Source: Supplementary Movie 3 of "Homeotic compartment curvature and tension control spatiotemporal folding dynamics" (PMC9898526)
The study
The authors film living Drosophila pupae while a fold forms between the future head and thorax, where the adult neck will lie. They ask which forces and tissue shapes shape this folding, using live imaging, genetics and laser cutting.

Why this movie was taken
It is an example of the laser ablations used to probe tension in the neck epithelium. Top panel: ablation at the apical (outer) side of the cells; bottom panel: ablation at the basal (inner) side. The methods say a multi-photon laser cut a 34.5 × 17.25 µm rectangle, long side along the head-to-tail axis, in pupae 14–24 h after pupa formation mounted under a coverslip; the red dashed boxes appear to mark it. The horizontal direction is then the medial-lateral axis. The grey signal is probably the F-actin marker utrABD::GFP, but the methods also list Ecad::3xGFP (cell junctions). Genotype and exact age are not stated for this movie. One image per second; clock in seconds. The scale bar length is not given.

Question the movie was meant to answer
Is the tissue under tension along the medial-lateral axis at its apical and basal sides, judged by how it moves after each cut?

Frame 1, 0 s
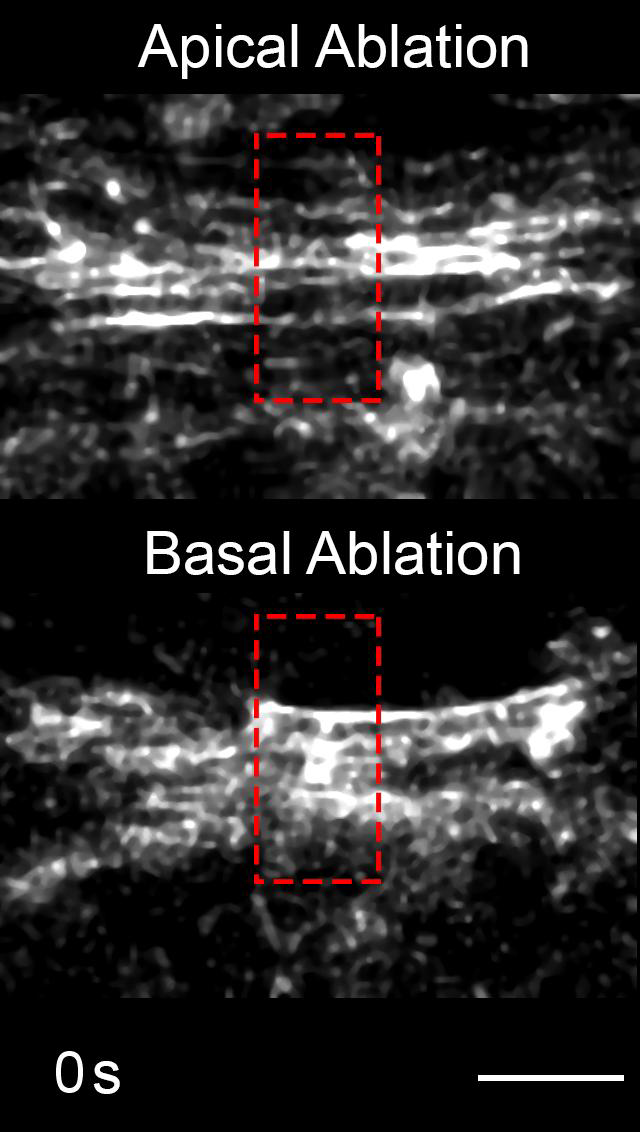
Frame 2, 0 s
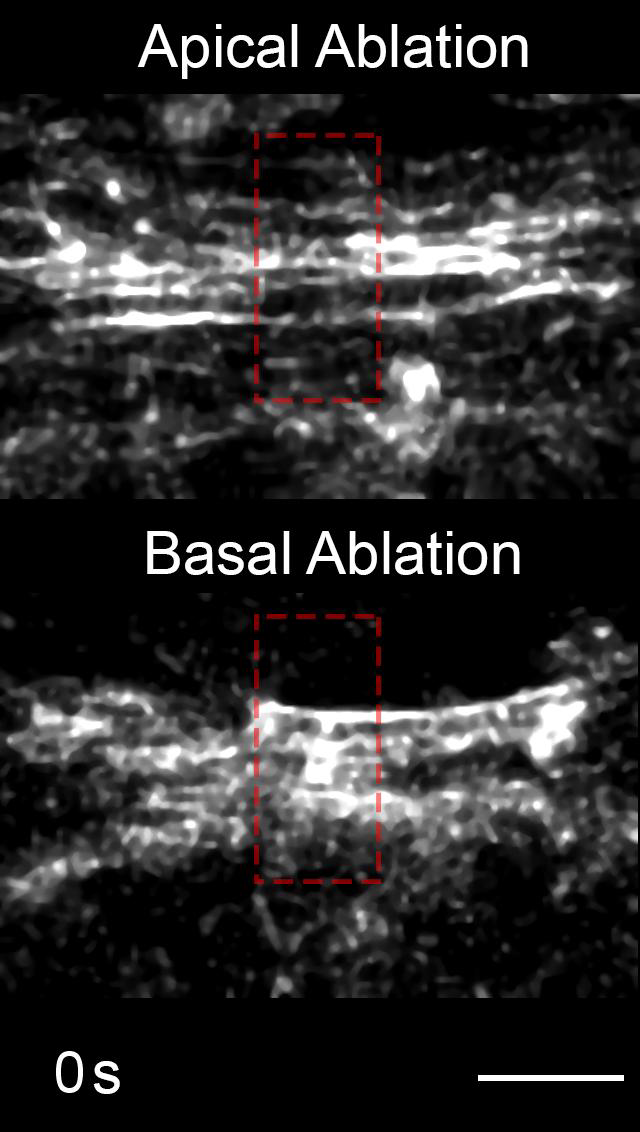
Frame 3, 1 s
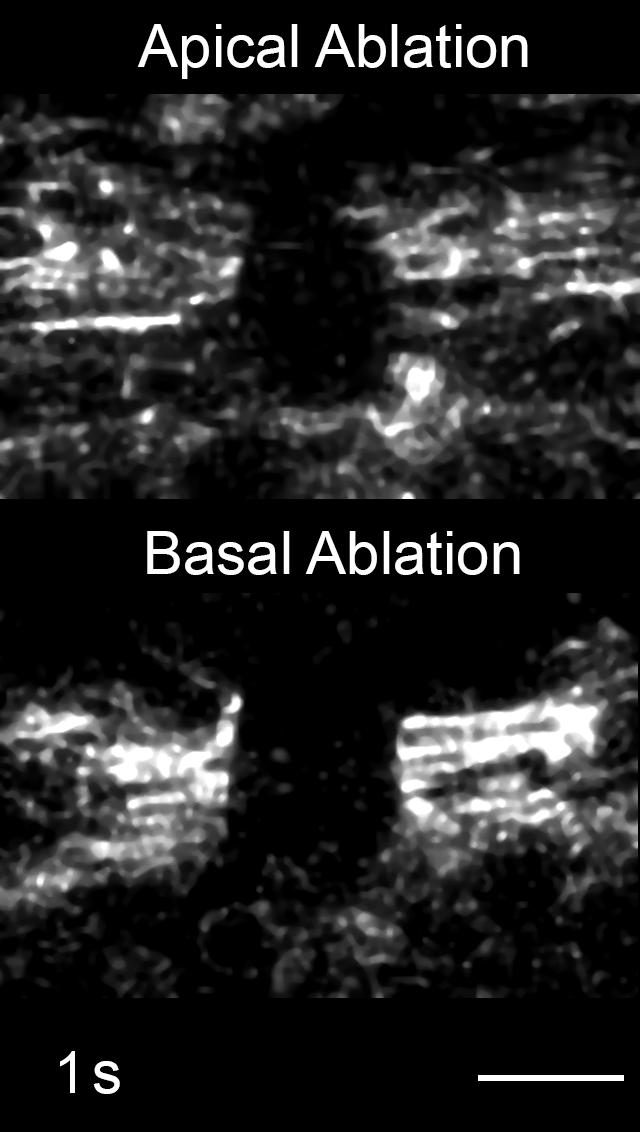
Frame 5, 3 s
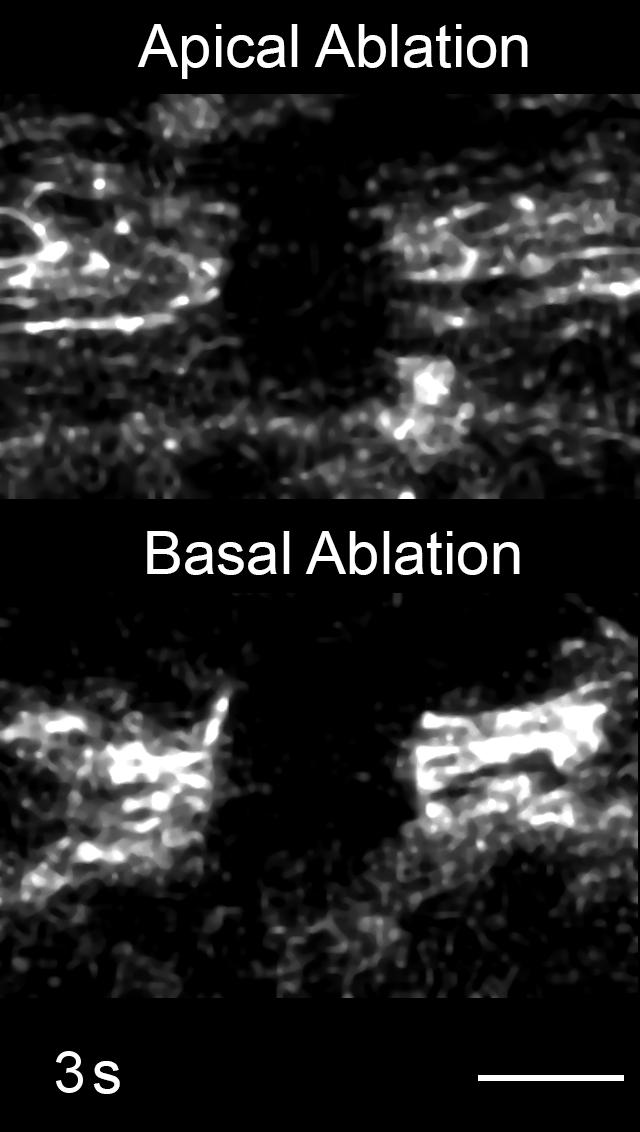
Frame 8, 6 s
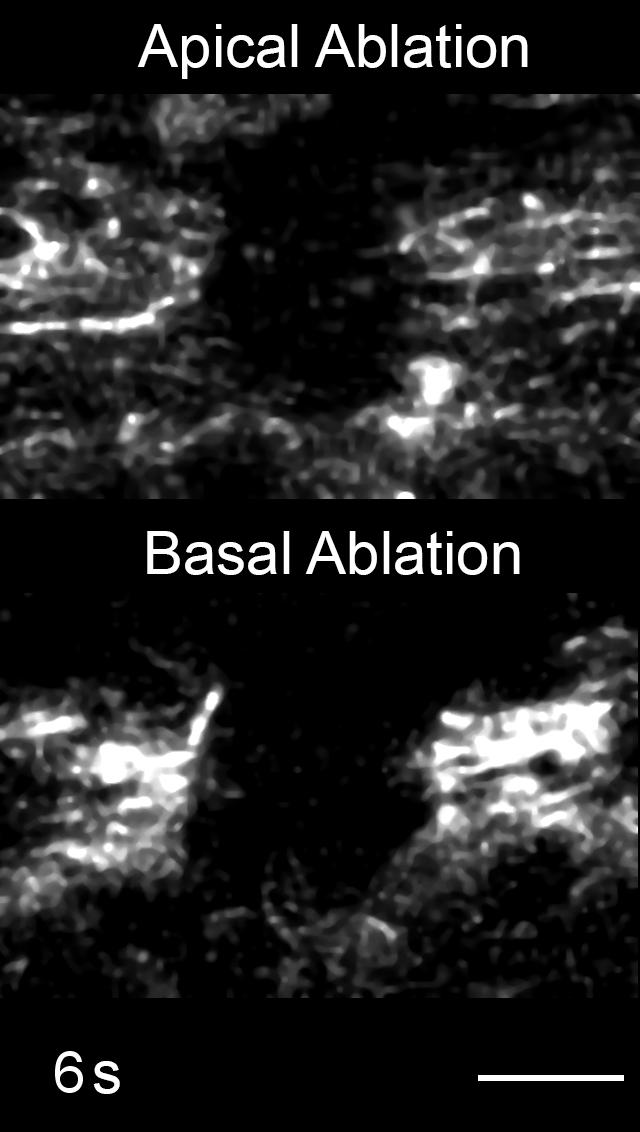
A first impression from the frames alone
Opposite signal response to release: apical strands dim, basal stumps brighten. Between the uncut image and 1 s, the long bright apical strands break into a dimmer, dotted mesh many micrometres beyond the cut, while both basal stumps become brighter and denser. Passive shortening should concentrate signal at both levels, so it does not explain the apical loss. Possible causes are strands going slack and leaving the focal plane, the apical surface moving outward once a curved cable stops pressing inward, laser bleaching beyond the box, or rapid loss of actin from strands that no longer carry load. If the movement is out of plane, it would show the inward force that the planar recoil cannot show.

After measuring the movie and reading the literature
Cut neck strands: apical dims, basal brightens
In the one fly pupa shown, actin signal drops in the main outer-side neck strands and rises in the inner-side stumps within one second of a laser cut, possibly because the freed tissue shifts through the thin imaging plane, a cause that this movie cannot test.

The tests that would settle the cause, a depth scan or side view just after each cut, repeats, and a non-cutting exposure, cannot be run on this movie. What follows is one pupa with one cut at each level.

The forming neck of the fly pupa carries actin strands running left to right on its outer (apical) and inner (basal) faces, here labelled with utrABD::GFP. The first reader saw apical strands dim and basal stumps brighten after the cut.

Seen: the change occurs in a single step between the uncut image and 1 s. If a cut strip merely shortens, its summed signal should be conserved; a synthetic recoil gave 0.97-1.00 and an imposed 20% dimming was recovered. In the movie the apical strip keeps 0.86 (left) and 0.88 (right), while the basal strip rises to 1.18 and 1.26. In unselected 30-row bands, the main apical strand bands fall in 4 of 4 cases, to about 0.8, and 11 of 17 basal bands rise by more than 5%, against frame-to-frame noise of 4-6%.

Several measurements narrow this. Over all apical rows the loss is only 3-11%. In the far half of the left strip it is nearly absent, 0.97. Apical patches that can still be recognised barely dim. The left posterior cable brightens along its ridge while the right posterior strands dim. Four of 17 basal bands fall, mostly at the anterior edge, as the strip jumps 1.5-2.4 um along the head-tail axis. So the opposite trend is real in the strips, but the apical part is local to the main strands.

Untested: the cause. Passive shortening alone does not fit, and bleaching is unlikely because the basal signal rises. My leading inference, about 0.5, is that the strip shifts or tilts in depth relative to one focal plane. The neck is a trough and no z-stack is described for these cuts. Against it, strip width gives no clear support, the direction is unknown, the midline curvature is small in this mount, and a refocus or sample shift during the cut is not excluded.

The source paper measures in-plane recoil. Supplementary Fig. 2b shows this same pupa without comment on brightness; Supplementary Fig. 6g,h tests depth only after lateral cuts; Supplementary Fig. 11 and Fig. 7 add none after probe cuts. The nearest paper opened reports loss of an apical indentation after acute actomyosin loss.

The practical lesson is modest: brightness changes in single-plane recoil movies should not be read as actin changes without depth data.

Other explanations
1) Refocus, stage or sample movement during the cut, without force content: about 0.2. For: single step, basal position jump. Against: apical landmarks outside the neck move little.
2) Laser bleaching beyond the box or gain change: about 0.05. Against: basal signal rises, and most head bands at the same distance beside the box do not dim (left rows 0-90: 1.10-1.13; right rows 60-90: 0.94, within noise). No non-cutting control exists.
3) Fast loss of actin or probe from unloaded apical strands: about 0.1. For: main strands fade and alignment falls; one T-cell paper suggests utrophin-WT-bound actin is under tension. Against: basal strands, also released, brighten; the left posterior cable ridge brightens although it was cut.
4) Passive shortening: cannot give the apical loss; adds roughly 10% to local density but not to totals. In-box material surviving at the stump edges could add several percent to the basal totals (inference), so the basal excess is an upper value.
5) Active basal contraction or recruitment: about 0.1. Against: complete by 1 s with no further rise.

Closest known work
PMC8896829 (passages opened) is nearest: in the Drosophila ventral furrow, acute actomyosin loss makes the initial apical indentation disappear quickly. Same: released tension lets tissue move out of plane. Differs: optogenetic, cross-section, minutes, another fold. Left as new here: only an unexplained opposite apical/basal signal step in one pupa.
PMC10366990 (passages opened): recoil protocol advising z-stacks before and after cuts, and noting that a weak laser only bleaches. Same: method and pitfall. Differs: tracheal cells in embryos.
PMC13614940 (passages opened): utrophin probes and actin tension in T cells; no ablation or epithelium.
PMC9081377 (title and abstract only): not opened.
In 6 searches no returned title or opening described opposite apical and basal actin signal after cuts.

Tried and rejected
Patch matching from frame 1 to 3 near the cut was unreliable. Bin-by-bin apical ratios (0.5-0.7) rest on an assumed displacement line and were not used for magnitude. Power spectra and strip width did not settle focus. My first contrast, 'head and thorax gain while the neck loses', was weakened: unselected bands outside the strands scatter from 0.94 to 1.13, much of it within noise. Movie 5 was tried as a side view but covers hours.

